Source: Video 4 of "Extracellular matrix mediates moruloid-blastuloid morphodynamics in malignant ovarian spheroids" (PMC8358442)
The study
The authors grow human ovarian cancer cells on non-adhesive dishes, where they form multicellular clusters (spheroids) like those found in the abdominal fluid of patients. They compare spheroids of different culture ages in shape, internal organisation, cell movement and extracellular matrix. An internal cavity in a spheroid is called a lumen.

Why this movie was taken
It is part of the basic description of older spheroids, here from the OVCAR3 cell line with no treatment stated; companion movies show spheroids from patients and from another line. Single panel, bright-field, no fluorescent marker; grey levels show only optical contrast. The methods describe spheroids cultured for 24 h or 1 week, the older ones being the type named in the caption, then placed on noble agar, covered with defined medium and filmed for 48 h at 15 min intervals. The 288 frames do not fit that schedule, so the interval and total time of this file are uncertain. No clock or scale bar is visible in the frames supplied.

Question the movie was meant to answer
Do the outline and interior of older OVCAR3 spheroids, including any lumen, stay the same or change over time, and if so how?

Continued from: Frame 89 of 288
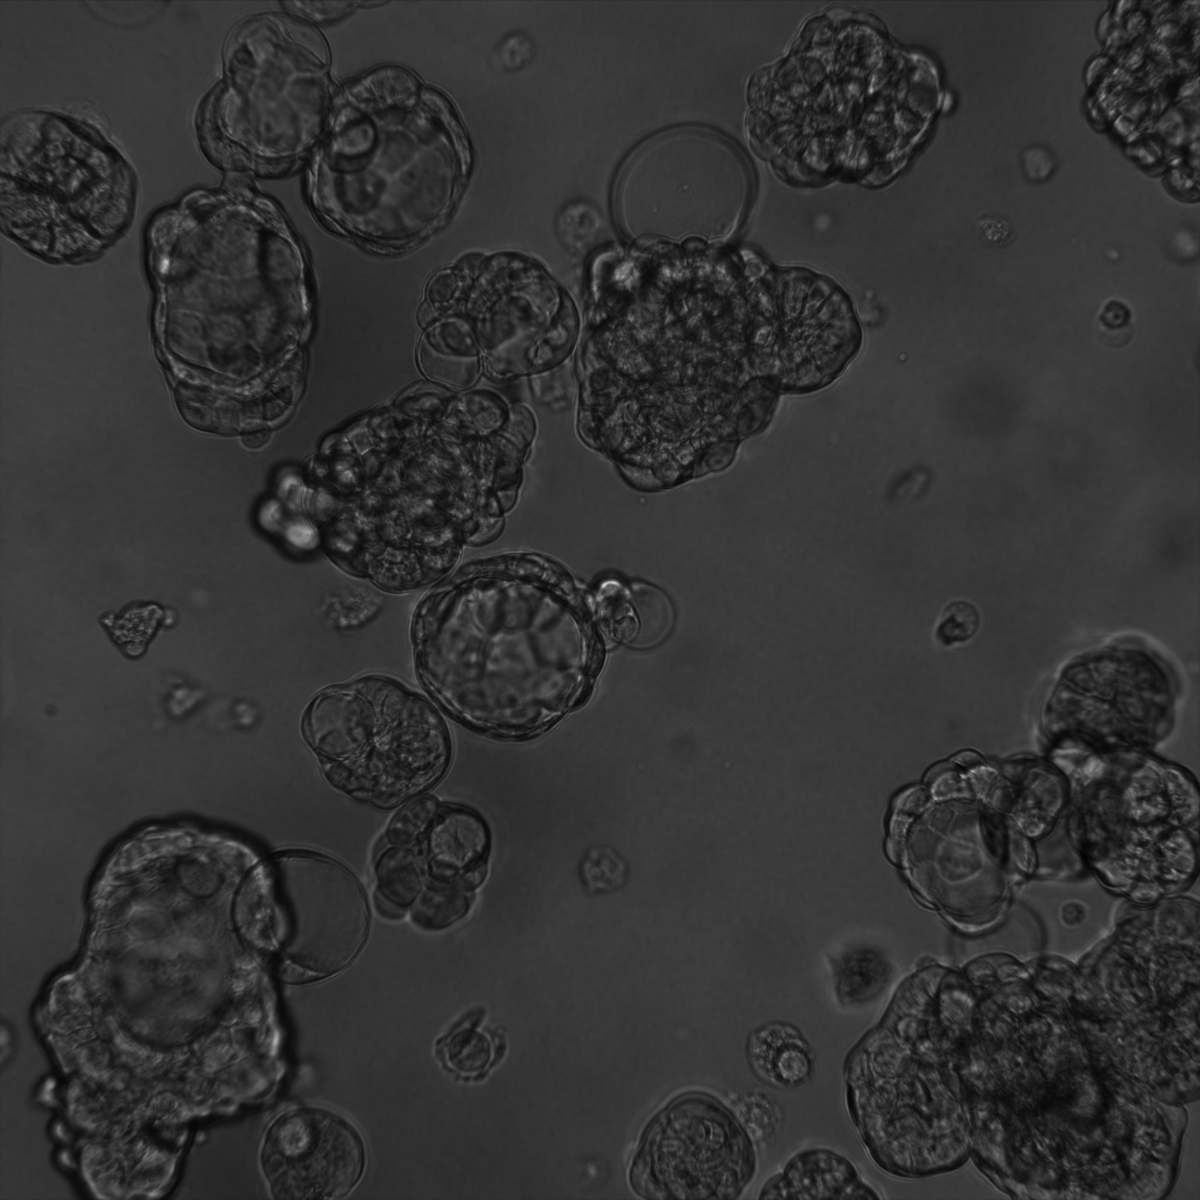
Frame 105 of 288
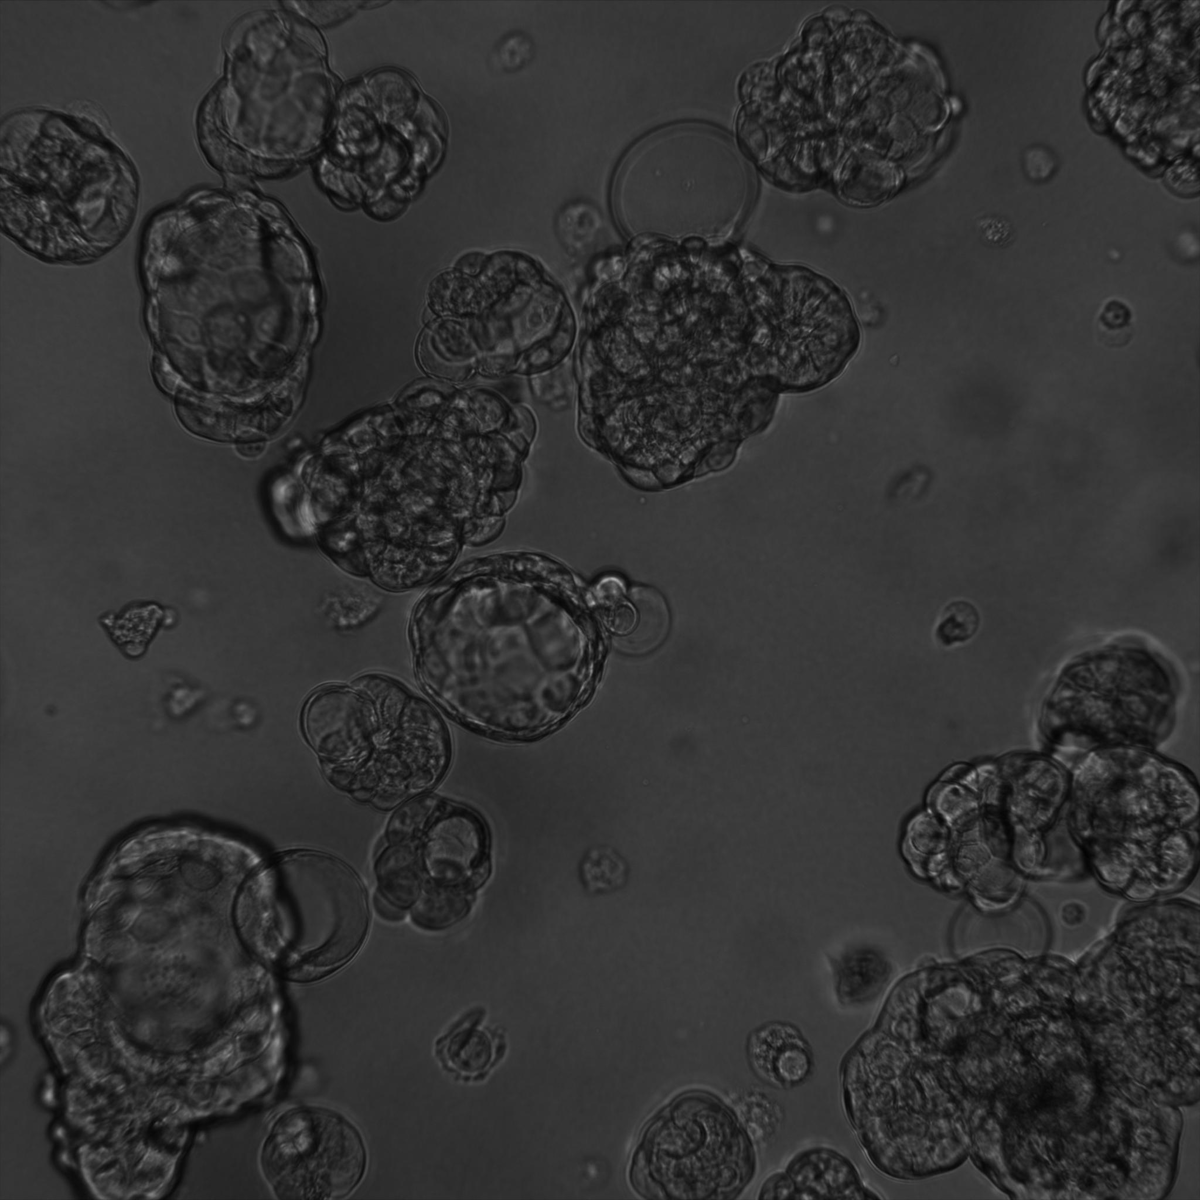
Filling and sudden emptying continue side by side, and the hollow spheroid touching the one under the upper-left thin-walled sphere gives the clearest collapse so far. It stays taut through most of the interval, then at the very end, between neighbouring samples, loses about a fifth of its diameter, roughly half its volume if near spherical. Its smooth rim becomes a tight cluster of bulging cells, as expected if the wall breached and tension-loaded cells recoiled. Its attached partner stays inflated, so their lumens are probably not connected. The chain spheroid, which had been refilling, loses most of its cavity in two steps a few samples apart, as if its leak opened twice, supporting repeated cycles.

The large oval spheroid instead widens gradually by a further 7% or so. The compact cluster beside the upper thin-walled sphere, apparently the one that shrank early on, gains about a sixth in area and a clearer, smooth-edged region on its far side. Lasting shrinkage therefore did not abolish its ability to fill. In the cluster below the central spheroid the thin-walled sphere moves back toward the edge and a notch returns beside it, which fits turning.

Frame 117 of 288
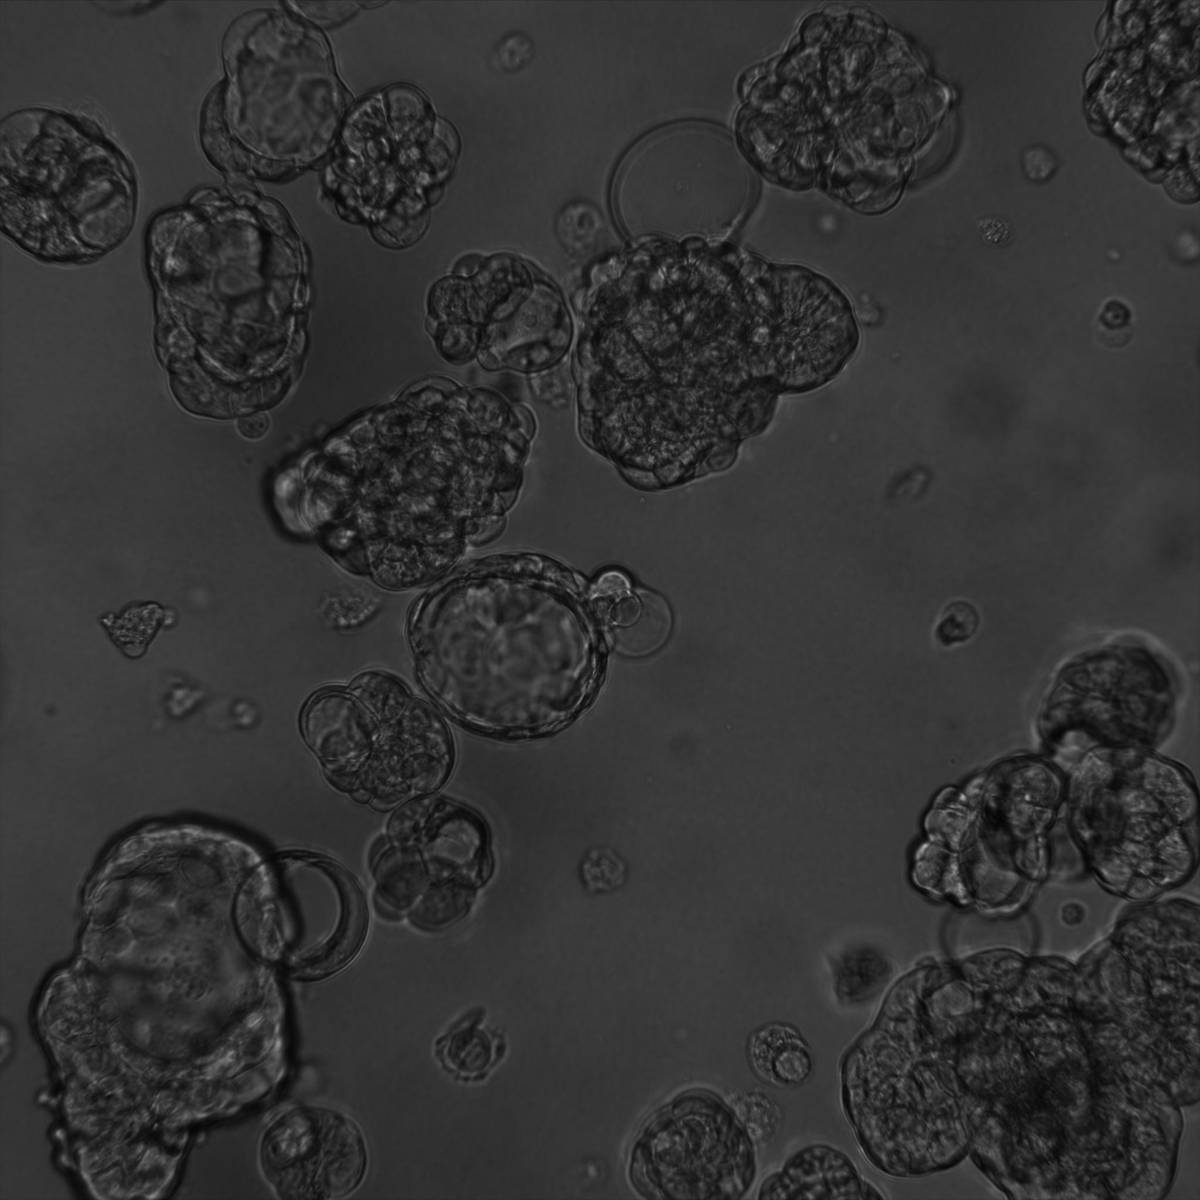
The large oval spheroid fails for at least the third time, which strengthens the case for repeated filling, breach and resealing. It keeps filling through most of the interval, then over two successive samples loses about an eighth of its length and a tenth of its width before levelling off. Its wall cells thicken and bulge, consistent with elastic and actomyosin recoil once luminal pressure drops. As before, the opening itself is not seen.

Just before this, the smaller cluster beside it loses its thin, smooth lobe, leaving compact bulging cells while its clear compartment on the opposite side remains. Even within one cluster, then, fluid compartments can probably empty separately. The spheroid that collapsed earlier shrinks for one more sample and then starts growing steadily, gaining about a fifth in area from its minimum, although its surface stays knobbly. Recovery can therefore begin almost at once.

On the large lower cluster, the thin-walled sphere keeps its outer outline while its pale crescent thickens and the clear space inside narrows. Fluid may be shifting between nested compartments, or a vacuole may be shrinking inside a swollen cell; simple leakage to the medium would not readily explain this.

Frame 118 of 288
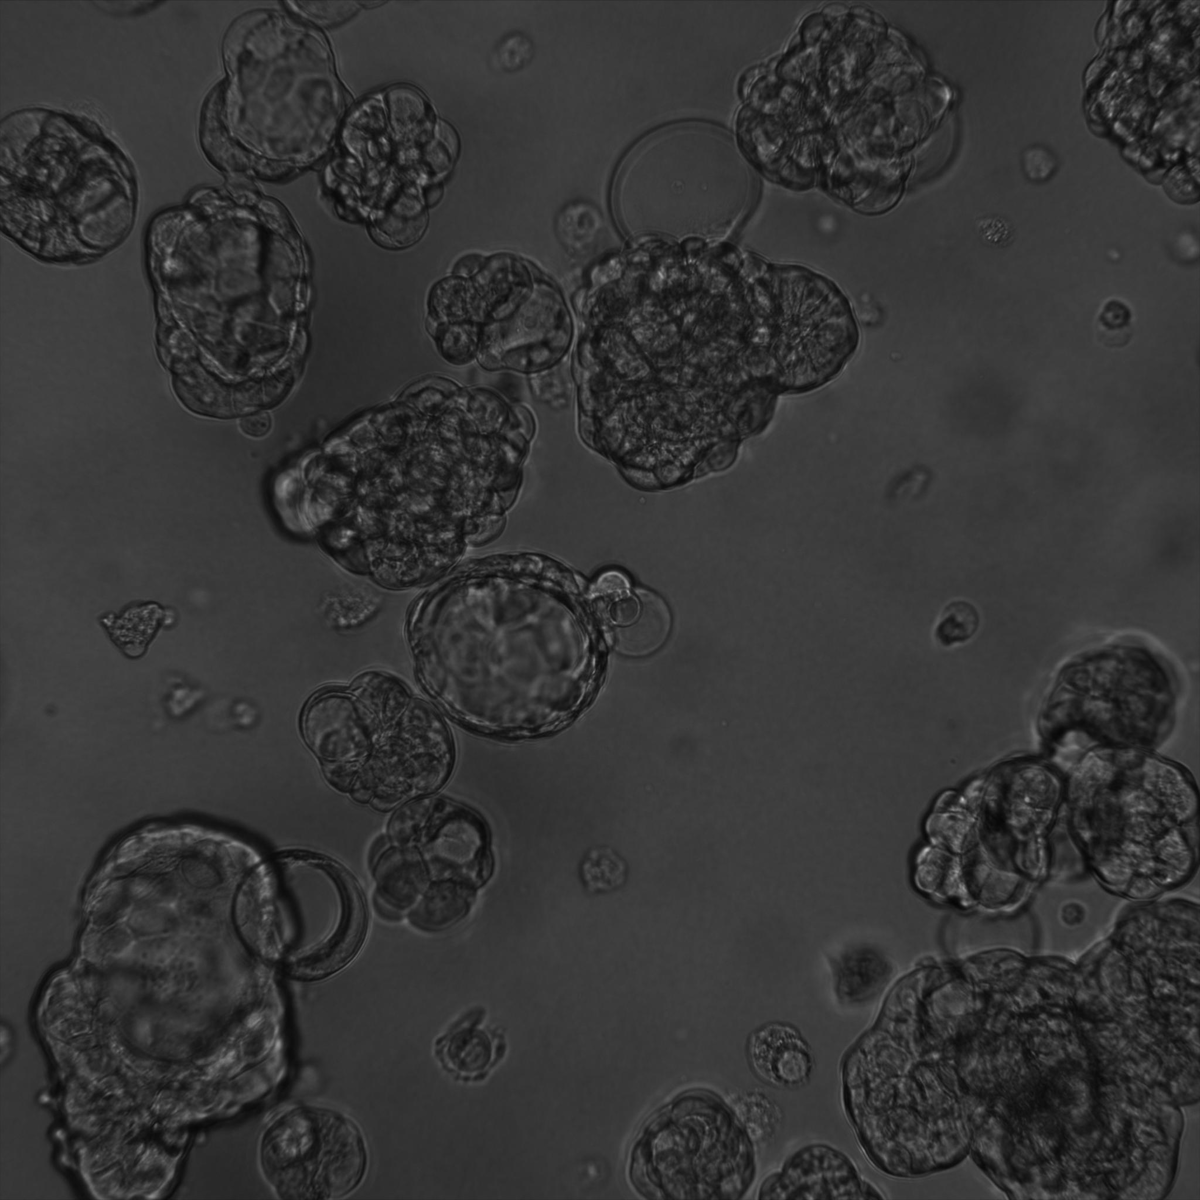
Little changes over this single sampling step, and that pause is informative: the large oval spheroid, which deflated over the few samples before, neither shrinks further nor clearly re-expands. Its recoil took only about two samples, while refilling, as after earlier collapses, needs many. The pause could mean that the leak has resealed, or only that pressure and wall tension have come into balance for now.

Inside its steady outline, the rounded body near the middle gives way to angular partitions and fine lines. These could be cell borders or folds in wall cells settling after losing tension, but the whole field brightens slightly and loses a little sharpness at this step, so an optical change may account for some of it. Whether the leak has resealed cannot be judged until the cavity grows again.

The smaller cluster beside the oval spheroid keeps its clear compartment, and the spheroid that collapsed earlier stays knobbly, its outline changing by no more than about 1%. The thin-walled spheres also hold their size, including the one with the pale crescent, so the fluid shift proposed there gains no further support from this step.

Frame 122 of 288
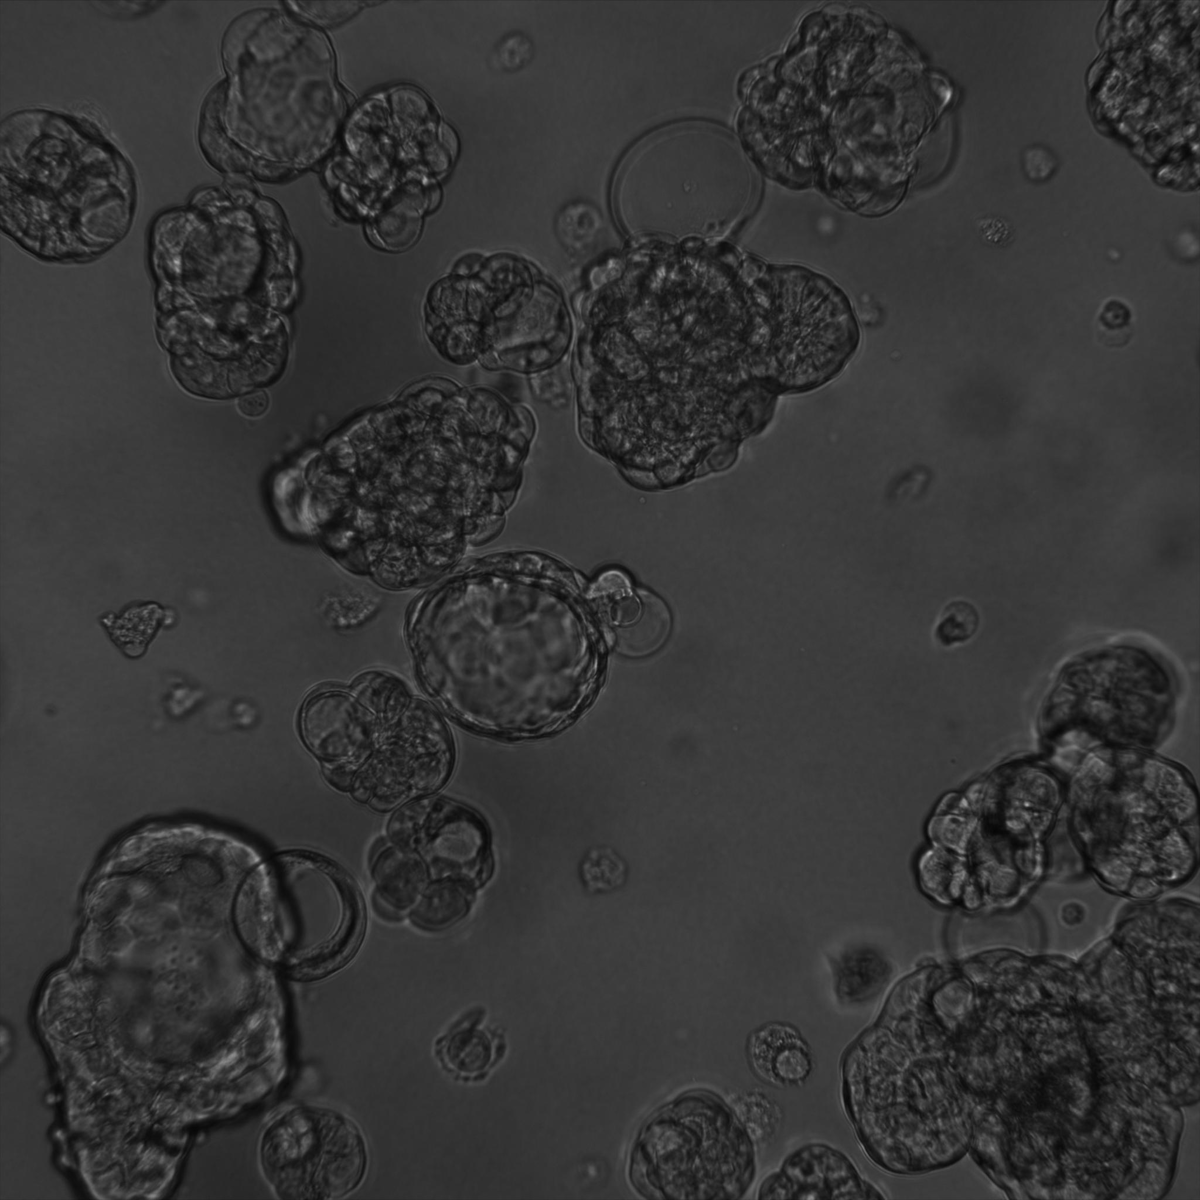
The large oval spheroid loses more luminal fluid, so its emptying comes in two bouts separated by a short pause. It holds its outline for about two samples, even swelling by 1% or so, then contracts in two nearly equal steps, ending almost a tenth shorter and narrower. The leak probably reopened, or a second one formed, before the junctions had regained strength. Further actomyosin contraction may have helped expel fluid, though bright-field shows neither tension nor the opening.

The collapse is uneven along the body. Bulging cells close in on the lower half and pinch a waist there, while a rounded cavity persists in the upper half. Folding wall cells may be trapping a pocket of fluid, leaving a smaller lumen that could refill.

In the chain spheroid, the small cavity left by its earlier losses also narrows as cells crowd around it. The central spheroid and largest thin-walled sphere keep their size, again pointing to local failure rather than a shared osmotic change.

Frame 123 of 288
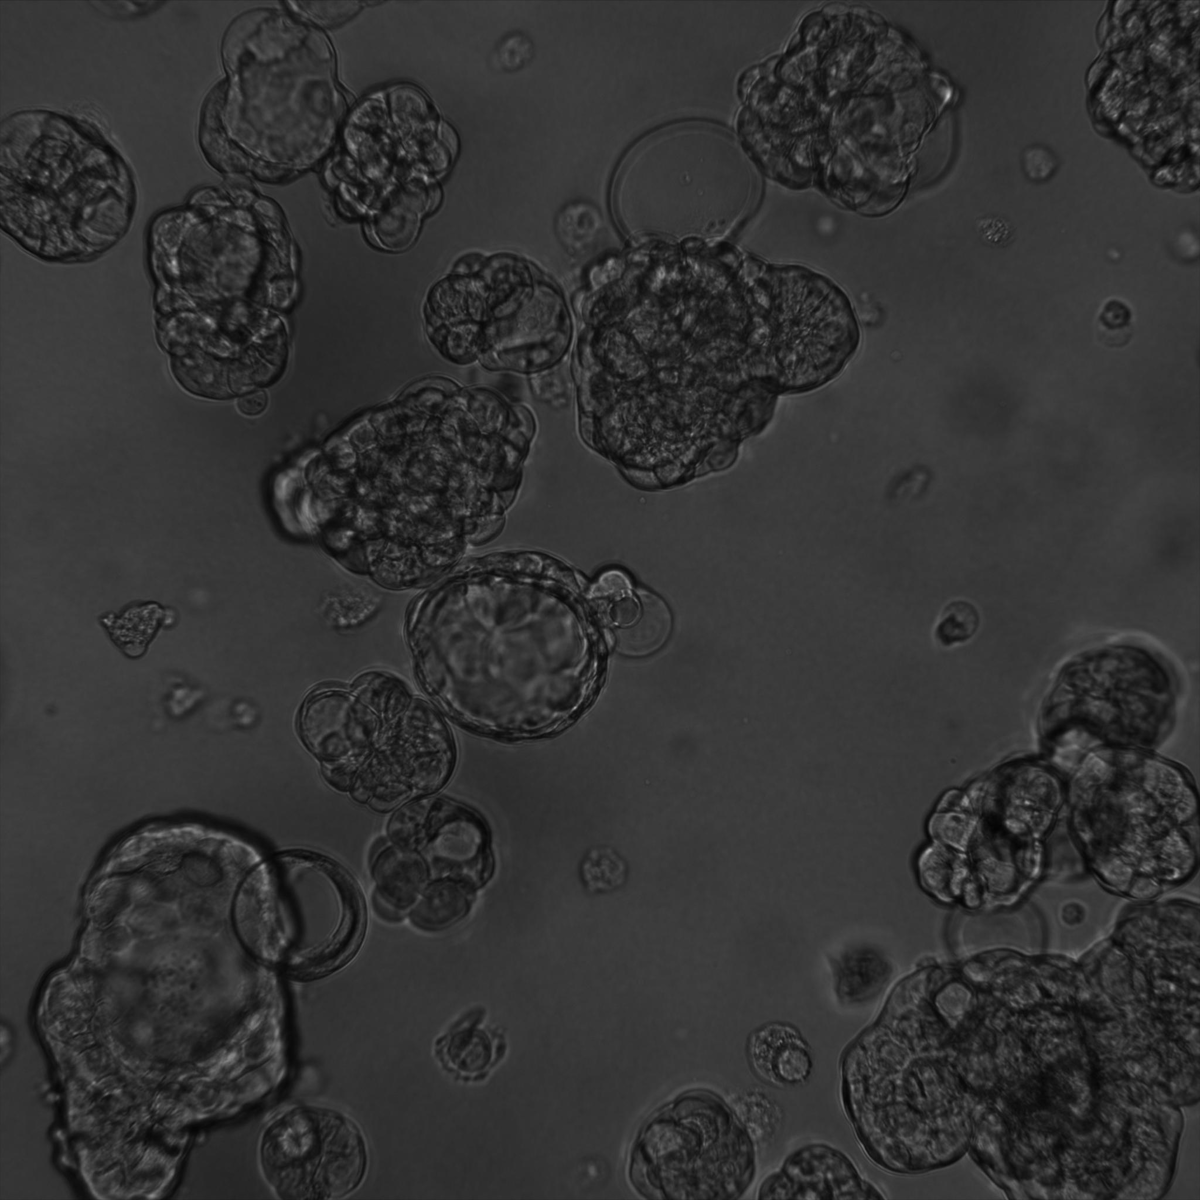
The large oval spheroid pauses after its second contraction: its length, width and waist are essentially unchanged, and the rounded cavity in its upper half persists. The wall cells therefore hold a smaller lumen for at least this one sample, as expected if the leak has resealed or if pressure inside and wall tension have come into balance. The previous pause ended in further shrinkage, so this one does not show that emptying is over, and there is no sign of refilling yet.

Inside the spheroid at the left edge, the rounded compartments become less distinct and the interior looks more crowded with cell borders, while the outline stays the same. Cells there may be shifting or turning within an intact wall, although a small focus change could do the same. The central spheroid and the large thin-walled spheres keep their size, so nothing here suggests a shared osmotic change.

